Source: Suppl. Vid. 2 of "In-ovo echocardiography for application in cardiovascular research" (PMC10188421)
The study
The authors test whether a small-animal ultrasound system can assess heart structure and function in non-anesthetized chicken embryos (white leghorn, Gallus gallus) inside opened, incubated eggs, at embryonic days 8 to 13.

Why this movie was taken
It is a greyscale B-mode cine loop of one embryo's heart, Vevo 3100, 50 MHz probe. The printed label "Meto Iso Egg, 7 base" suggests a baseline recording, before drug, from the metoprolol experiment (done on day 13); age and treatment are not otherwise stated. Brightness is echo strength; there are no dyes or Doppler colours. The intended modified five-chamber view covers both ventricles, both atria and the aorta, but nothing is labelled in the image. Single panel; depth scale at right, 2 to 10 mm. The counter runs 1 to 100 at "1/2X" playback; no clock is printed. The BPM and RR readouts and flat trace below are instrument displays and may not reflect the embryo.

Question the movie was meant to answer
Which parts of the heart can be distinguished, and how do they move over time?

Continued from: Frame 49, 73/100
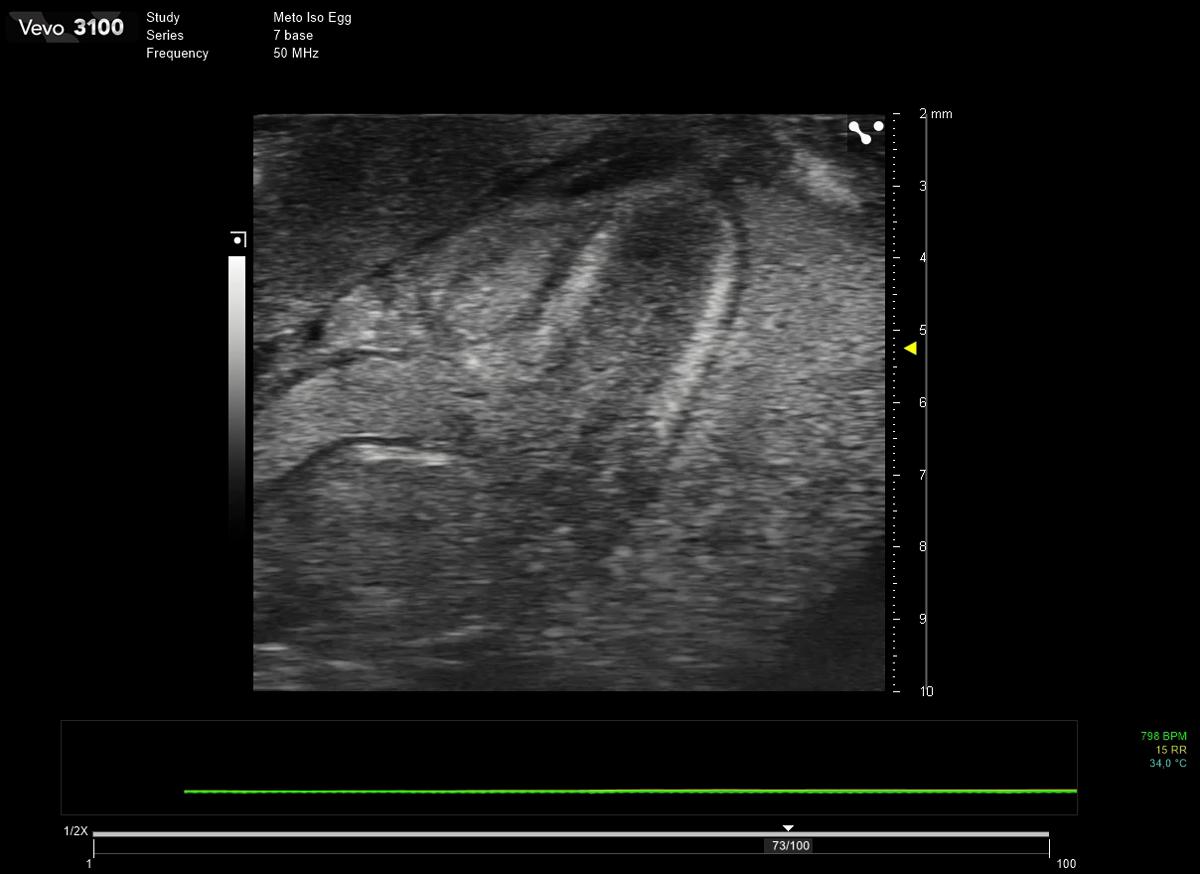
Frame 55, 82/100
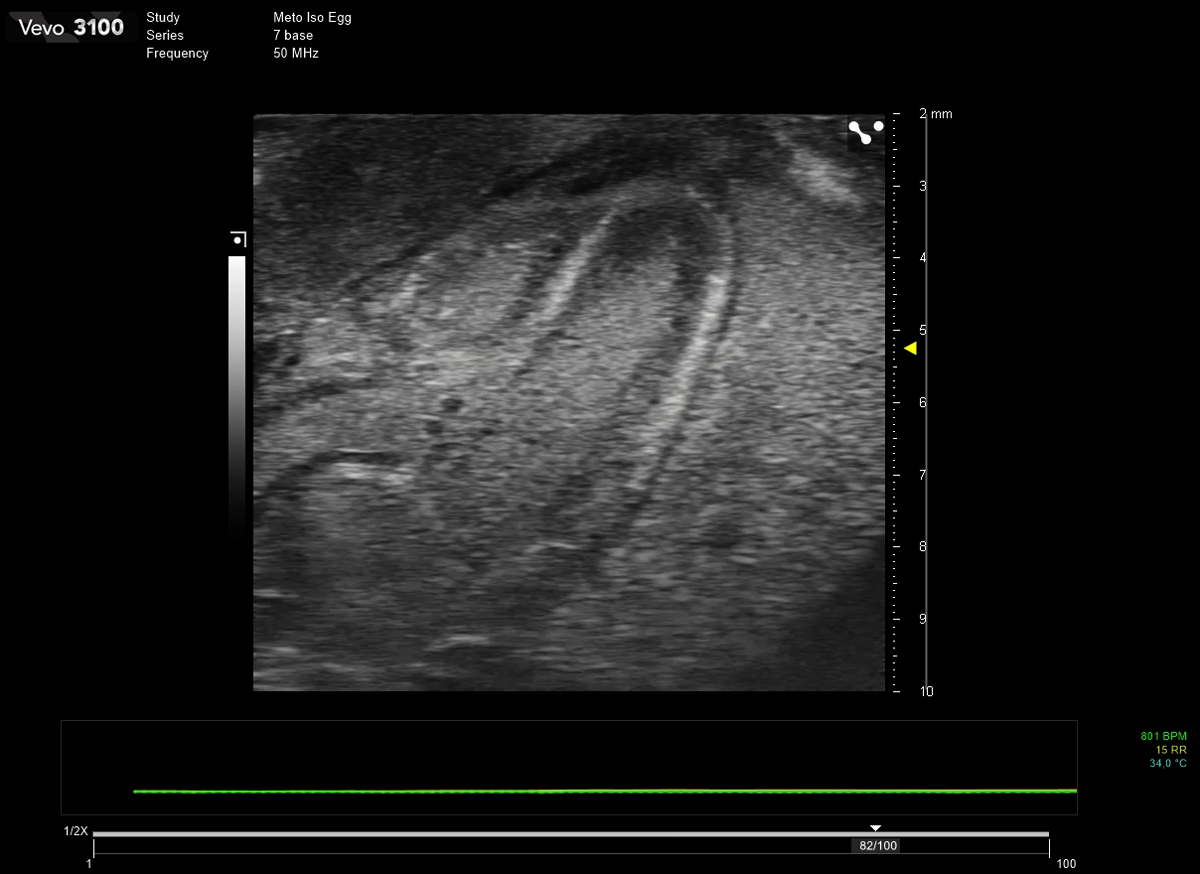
The ventricles pass from end-systole into relaxation and their fourth visible refilling. The probable left ventricle closes almost completely by 74–76/100 and stays so through 77/100. Speckled blood parts septum from free wall by 79/100, then spreads quickly toward the apex. By 82/100 the lumen is broad, although a dark muscle cap remains. Ca²⁺ removal has presumably let crossbridges detach: the free-wall layer slims, and its basal end extends toward the base as fibres lengthen, again about 23 counts after the last beat.

Dark marks at the septal end of the basal channel are present by 74–77/100, before the lumen reopens. By 79–82/100 they form a broken row across the channel's mouth. This order fits aortic valve closure preceding inflow, though no leaflet is followed.

The probable right ventricle regains a rounded outline by 79/100 and expands outward by 82/100. I saw no complete closure, so the pocket at 73/100 was probably residual blood. The short echo near 8 mm also returns, supporting an atrioventricular leaflet or annulus.

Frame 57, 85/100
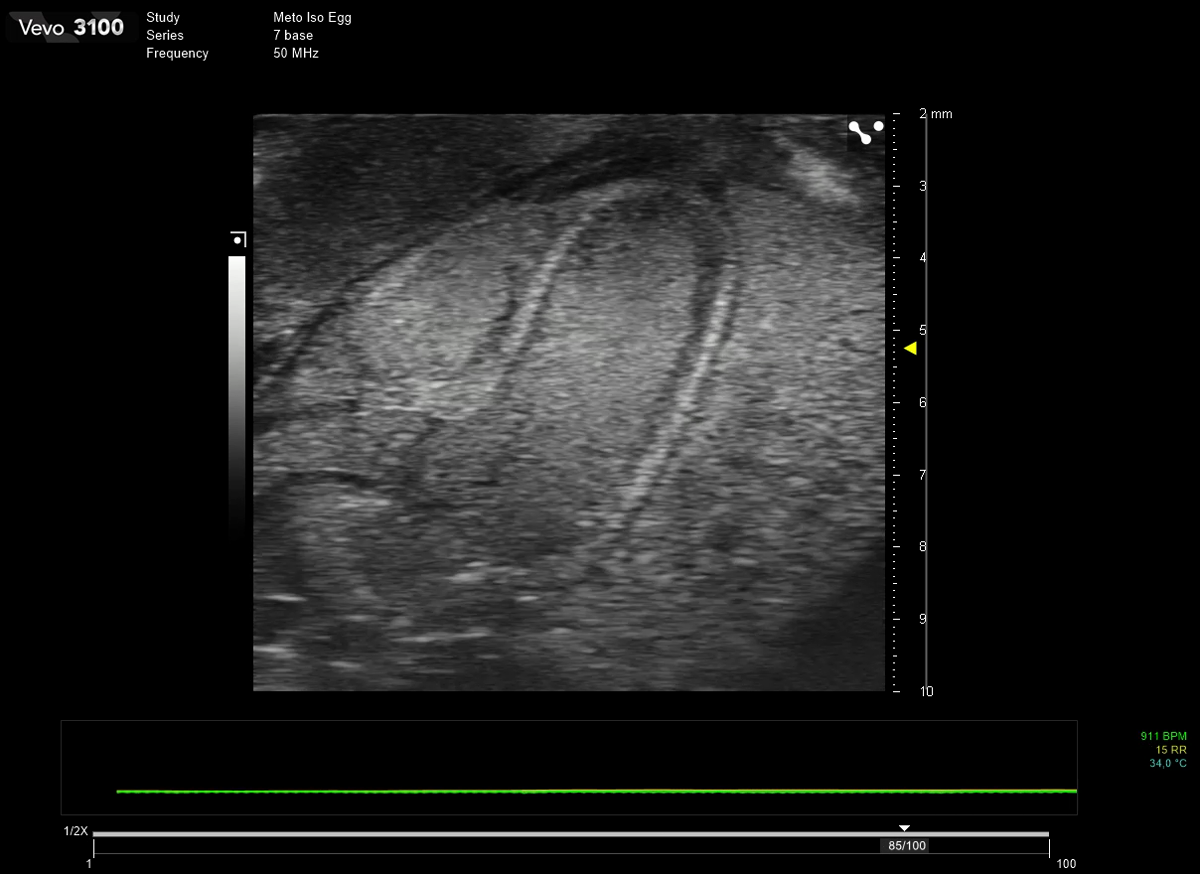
The left and right atria are probably contracting, pushing a last bolus of blood into ventricles that are already relaxed. In the probable left ventricle, an apical muscle cap is still clear at 83/100. By 85/100 blood reaches almost to the apex and only a thin rim remains, while septum and free wall slim and lengthen as their fibres stretch. The apical muscle thins fairly steadily, but the base speeds up: the basal wall behind the aortic root moves from about 7.0 to 7.4 mm, several times faster than in early filling. Behind it, the probable left atrium loses about 0.4 mm of depth between 83 and 85/100. This acceleration recurs in all four visible fillings, about 23 counts apart, as expected of a kick set by the pacemaker, although no atrial wall is seen shortening.

The probable right ventricle fills in the same step into a large rounded pool, its outer wall pressing outward. The border between its base and the root moves from about 5.8 to 6.1 mm, so both sides lengthen toward the base. The putative leaflet or annulus moves from about 8.0 to 8.4 mm with them.

Dark bands at the septal end of the root are clearest at 83/100 and partly persist, consistent with a closed aortic valve.

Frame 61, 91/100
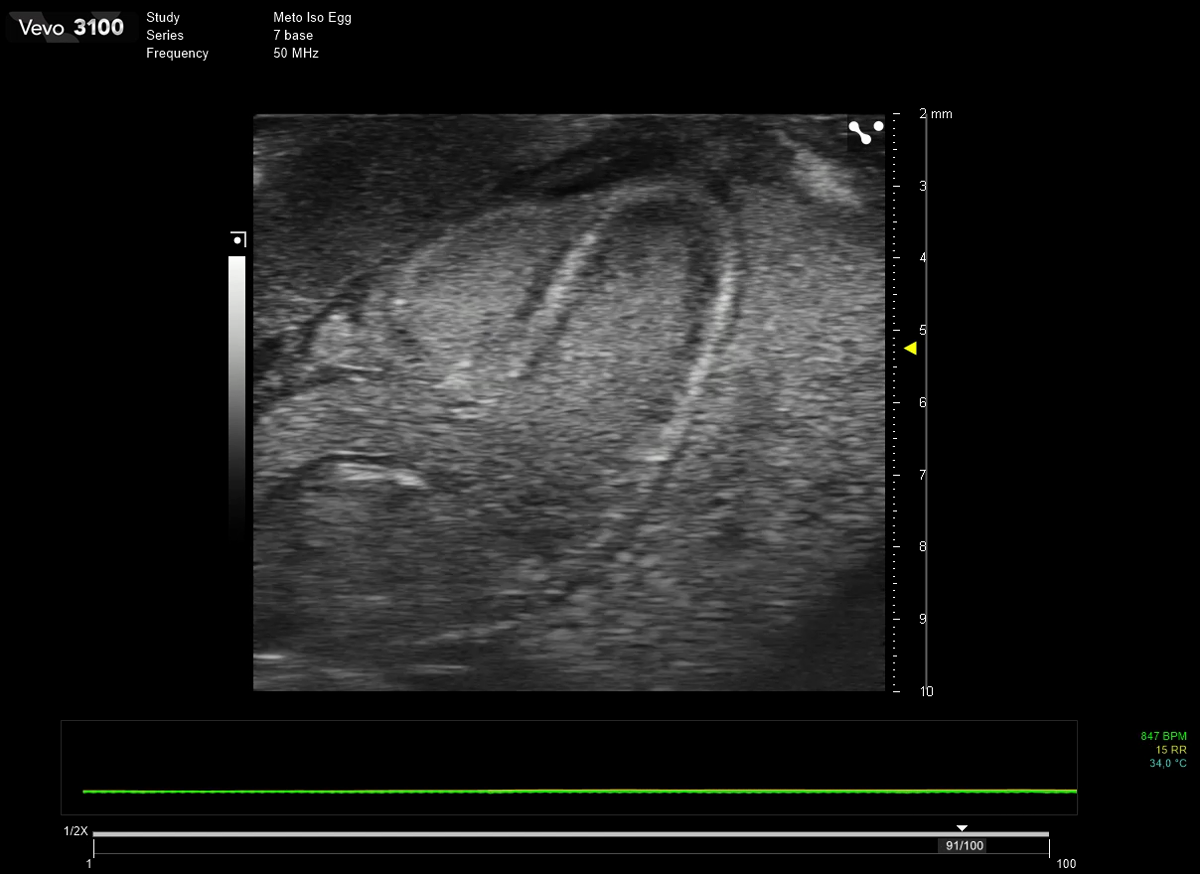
The ventricles finish filling and enter their fifth visible contraction. The probable left ventricle stays wide and thin-walled through 88/100. By 89/100 its mid-wall layer is retreating from the base, and by 91/100 dark muscle thickens at the apex and free wall, presumably as Ca²⁺ re-engages crossbridges. The lumen is still broad, so ejection is early, about 23 counts after the last onset. The probable right ventricle shrinks too.

Dark bands at the root's septal end persist at 86/100 but largely clear by 88–89/100, around contraction onset. The root then widens from about 1.0 to 1.2 mm with continuous speckle, fitting aortic valve opening.

The basal wall rises from about 7.35 to 7.0 mm. Behind it, the left atrial reading strengthens: a more evenly speckled space is bounded by a curve running from the free wall's base toward 9.3 mm, and its depth grows from about 1.9 to 2.2 mm, as expected of an atrium refilling.

A bright, dark-edged patch beside the right ventricle's base becomes distinct again, as it did early in the last contraction. It is perhaps right atrial or outflow tissue.

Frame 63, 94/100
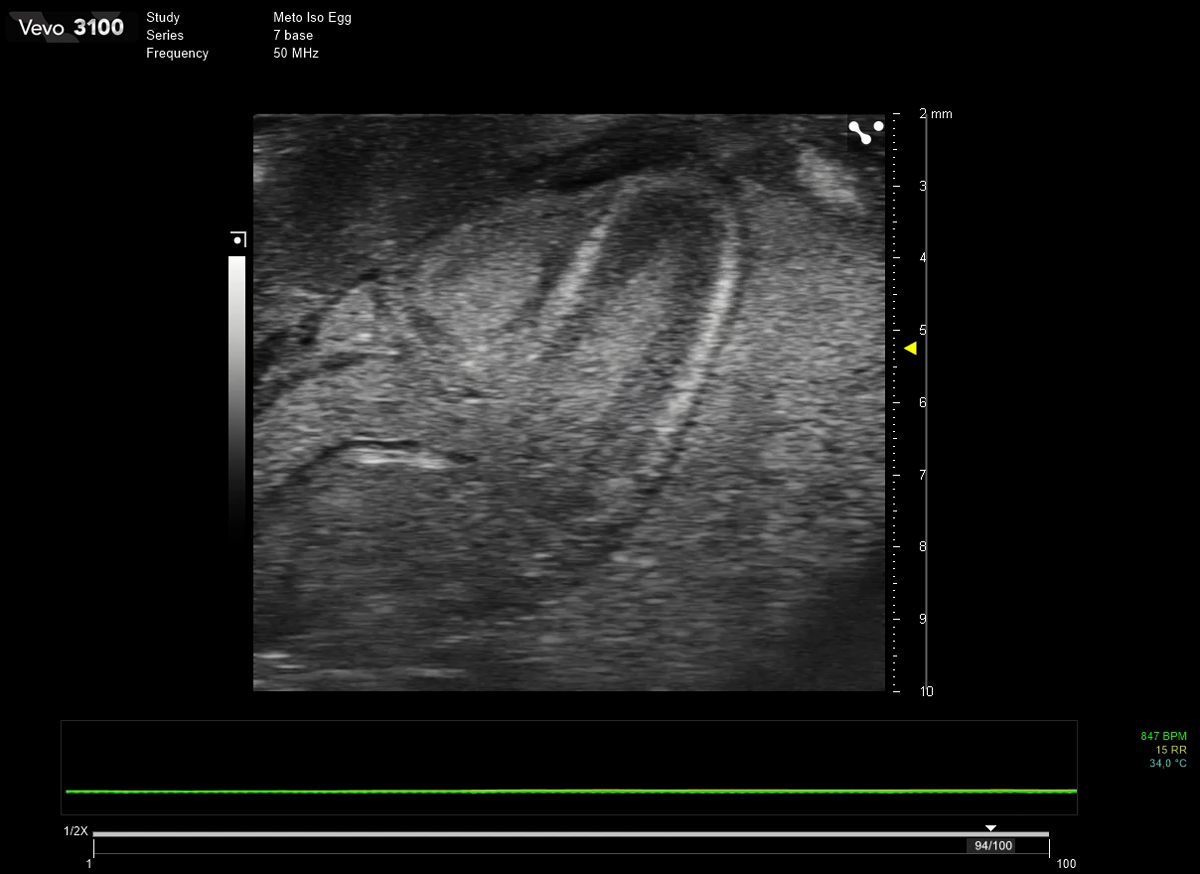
The ventricles move from early into strong ejection, with probable crossbridge cycling still shortening and thickening the muscle. In the probable left ventricle, narrowing is modest to 92/100. By 94/100 dark myocardium has built up along the septum, free wall and apical cap, leaving an oblique strip of speckled blood pointing toward the base. The septal core and mid-wall layer broaden, and the basal wall rises from about 7.0 to 6.8 mm. This matches about 71/100, 23 counts earlier, so the rhythm holds. The apex shifts about 0.1 mm toward the probe, and tissue outside the heart shifts too, so the embryo has probably moved slightly.

The aortic root shifts toward the apex with sharper borders, and is just past its widest, about 1.2 mm at 92/100.

The probable right ventricle shrinks to a tapering blood pocket, and a dark band now separates it from the bright basal patch, which gains crisp edges. That band is probably contracting muscle. It could include the right atrioventricular valve, a muscular flap in birds (PMC6958432), which would make the patch right atrium, but a filling outflow vessel fits too. The probable left atrium's far border is fainter but stays near 9.25 mm, so its depth still grows, to about 2.45 mm.

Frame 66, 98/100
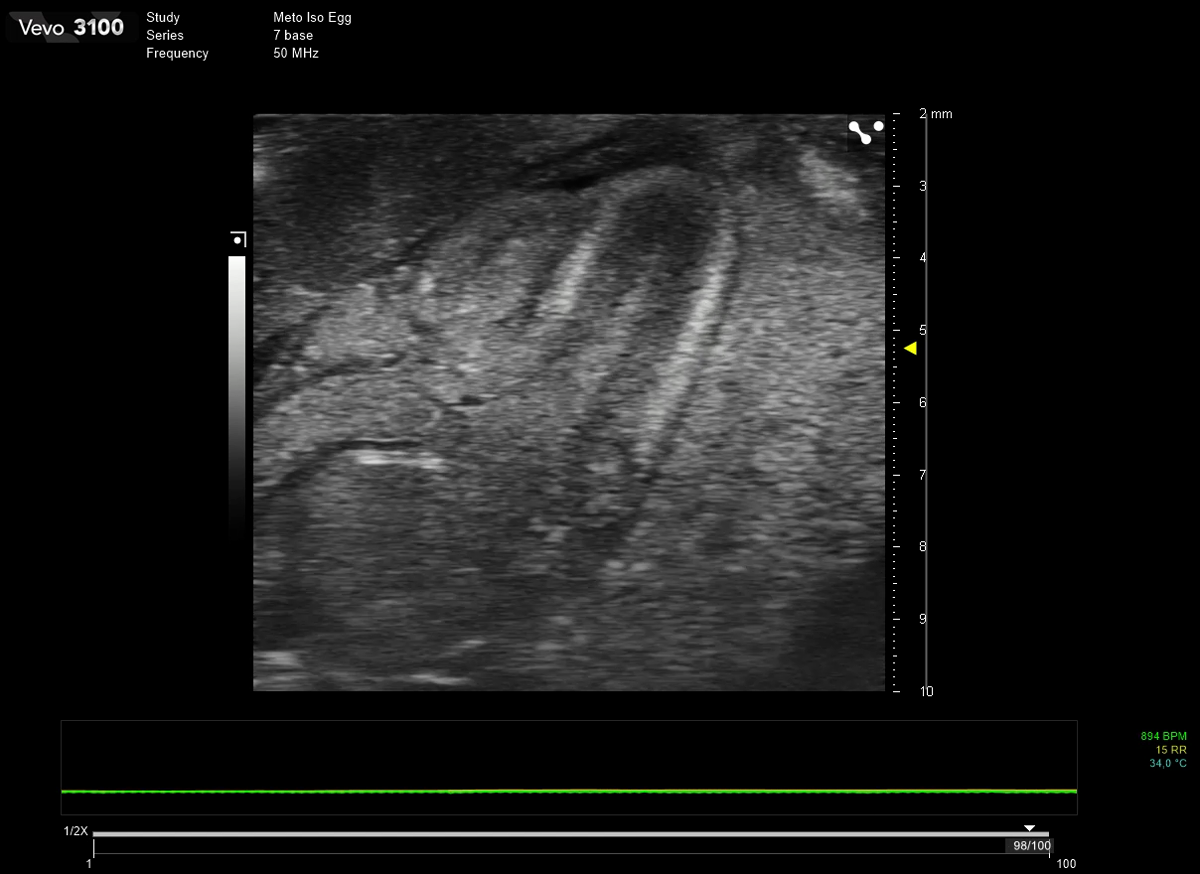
The ventricles complete their fifth visible ejection and approach end-systole. In the probable left ventricle, the strip of speckled blood is still clear at 95/100. By 97–98/100 dark myocardium has closed over most of it, leaving faint streaks between septum and free wall. Sarcomeres are presumably near their shortest: the mid-wall layer broadens, while the basal wall holds at about 6.8 mm, so longitudinal shortening has ended. This matches about 75/100, so the rhythm stays near 23 counts. More speckle remains than in the earlier end-systoles. Tissue outside the heart has shifted by about 0.1 mm since 91/100, so the embryo has probably moved and the slice now cuts the ventricle differently; weaker emptying need not be the reason.

The probable right ventricle narrows to a streaky pocket as its outer wall draws in. The bright patch at its base broadens meanwhile, fitting a filling right atrium or a distended outflow vessel.

Dark marks at the septal end of the aortic root strengthen by 97/100, and at 98/100 a thin curved edge bulges within the root's mouth. This could be an aortic cusp closing as ventricular pressure falls, the best leaflet candidate so far, though it is seen only once.

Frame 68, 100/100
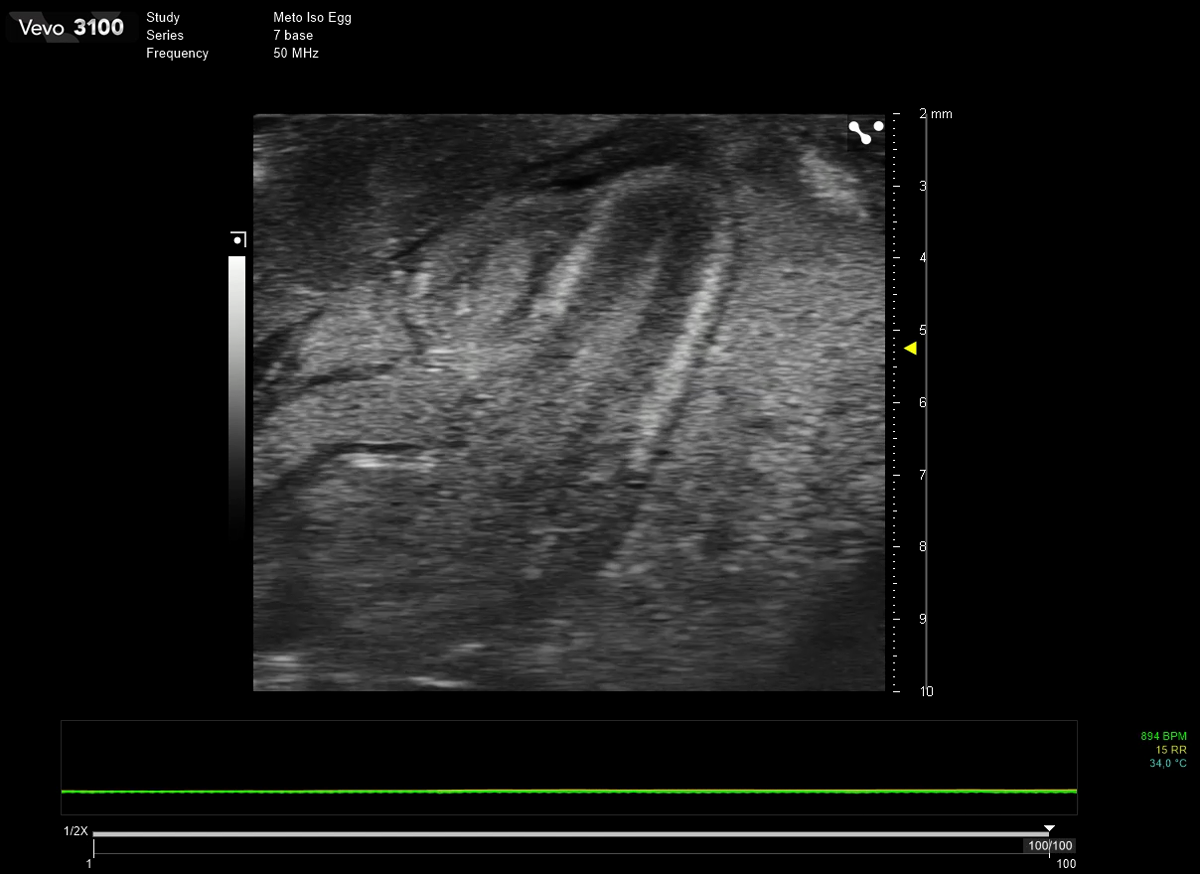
The ventricles leave end-systole and begin their fifth visible refilling. In the probable left ventricle, faint streaks at 98/100 become a more continuous strip of speckled blood by 100/100, parting septum from free wall below a still-thick apical cap. Ca²⁺ removal has presumably released enough crossbridges for pressure to fall below atrial pressure, although the slight shift of the embryo since 91/100 could contribute to the change. The mid-wall layer slims while the basal wall hardly moves. The probable right ventricle's blood pocket also becomes clearer.

The curved edge in the aortic root is gone by 99/100, so my cusp reading stays unconfirmed. A row of dark marks crosses the root's mouth at 99–100/100, and the root has narrowed from about 1.1 to just under 1.0 mm. Both repeat the early-relaxation picture of previous beats and fit a closed valve and a recoiling artery, though no leaflet is followed.

Reopening recurs about every 23 counts, indicating a regular rhythm. The left ventricle and septum are the best-resolved parts; aortic root and left atrium remain probable, and valves uncertain.

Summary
The late-stage chick embryo's heart works as a rhythmic pump: muscle thickens and shortens to expel blood, then relaxes and is refilled from the atria. Ca²⁺ release and removal in the cardiomyocytes presumably drive each beat, though the movie shows only wall motion. The probable left ventricle is already ejecting at 1/100, closes by about 5–8/100, and refills from 10/100. It closes almost completely again around 29–30, 51–55 and 74–77/100, and less fully at 97–98/100. It reopens near 32, 57, 79 and 100/100, so a beat lasts about 23 counts, with little variation. Absolute heart rate cannot be derived without frame timing. The probable right ventricle shrinks and fills in step, but keeps some blood at end-systole in this section. During contraction the base moves about 0.6 mm toward a nearly fixed apex, adding lengthwise shortening to inward squeezing. Late in filling, the base moves away from the apex several times faster than before. Behind the base, a probable left atrium deepens from about 1.9 to 2.5 mm while the ventricles contract, and loses most of that late in ventricular filling. From about 91/100 the embryo shifts slightly.

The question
The movie answers it partly. The elongated, probable left ventricle, the septum and the free wall are clear. Frames 16, 61 and 85/100 show the cavity wide, 1 and 26/100 show it narrowing, 54/100 shows it closed, and 58 and 82/100 show it refilling. A second, probably right, ventricle is recognisable and moves with it, but its borders blur too much for precise timing. The basal channel is probably the aortic root: it widens from about 0.95 to 1.2 mm at each contraction onset, then narrows again before the left ventricle has refilled, as an artery would and a filling atrium would not. Dark bands at its septal end clear near contraction onset (42–45, 66, 88–89/100) and return around end-systole. The left atrium is likely (54, 61, 69, 91/100), and the right atrium remains unidentified. An echo near 8 mm, moving to 8.4 mm late in filling, recurs at the same phase and probably marks the atrioventricular plane, but no valve leaflet is reliably followed.

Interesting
First, the probable left ventricular cavity almost disappears at end-systole. This could mean a very high ejection fraction, or a slice passing off the chamber's centre. The last systole, in which the embryo had shifted by about 0.1 mm and more blood stayed visible, suggests that the slice position matters. I am confident of the closure but not of its cause; short-axis or three-dimensional imaging would separate these.

Second, filling speeds up near its end, with fast base motion at 14–16, 36–38, 60–61 and 83–85/100 and a loss of left atrial depth in the same step. An atrial kick is likely. Separate passive and active inflow peaks are known from day-5 chick embryos (PMC6527763), and in adult pigeons the active wave is the faster (PMC6958432). No atrial wall is seen shortening here. Confidence is moderate; pulsed Doppler of inflow with a usable ECG, or M-mode across the atrium, would test it.

Third, bright layers run inside the septum and free wall, between darker muscle, and become shorter and broader as the wall contracts. In other hearts, fibres perpendicular to the beam scatter most strongly, and collagen contributes to this (PMC10643982). Mid-wall circumferential fibres might therefore stand out from oblique inner and outer fibres; connective tissue is an alternative. The layering is clear, its cause a guess. Tilting the probe, then matching images to fibre-orientation and collagen histology, would test it.

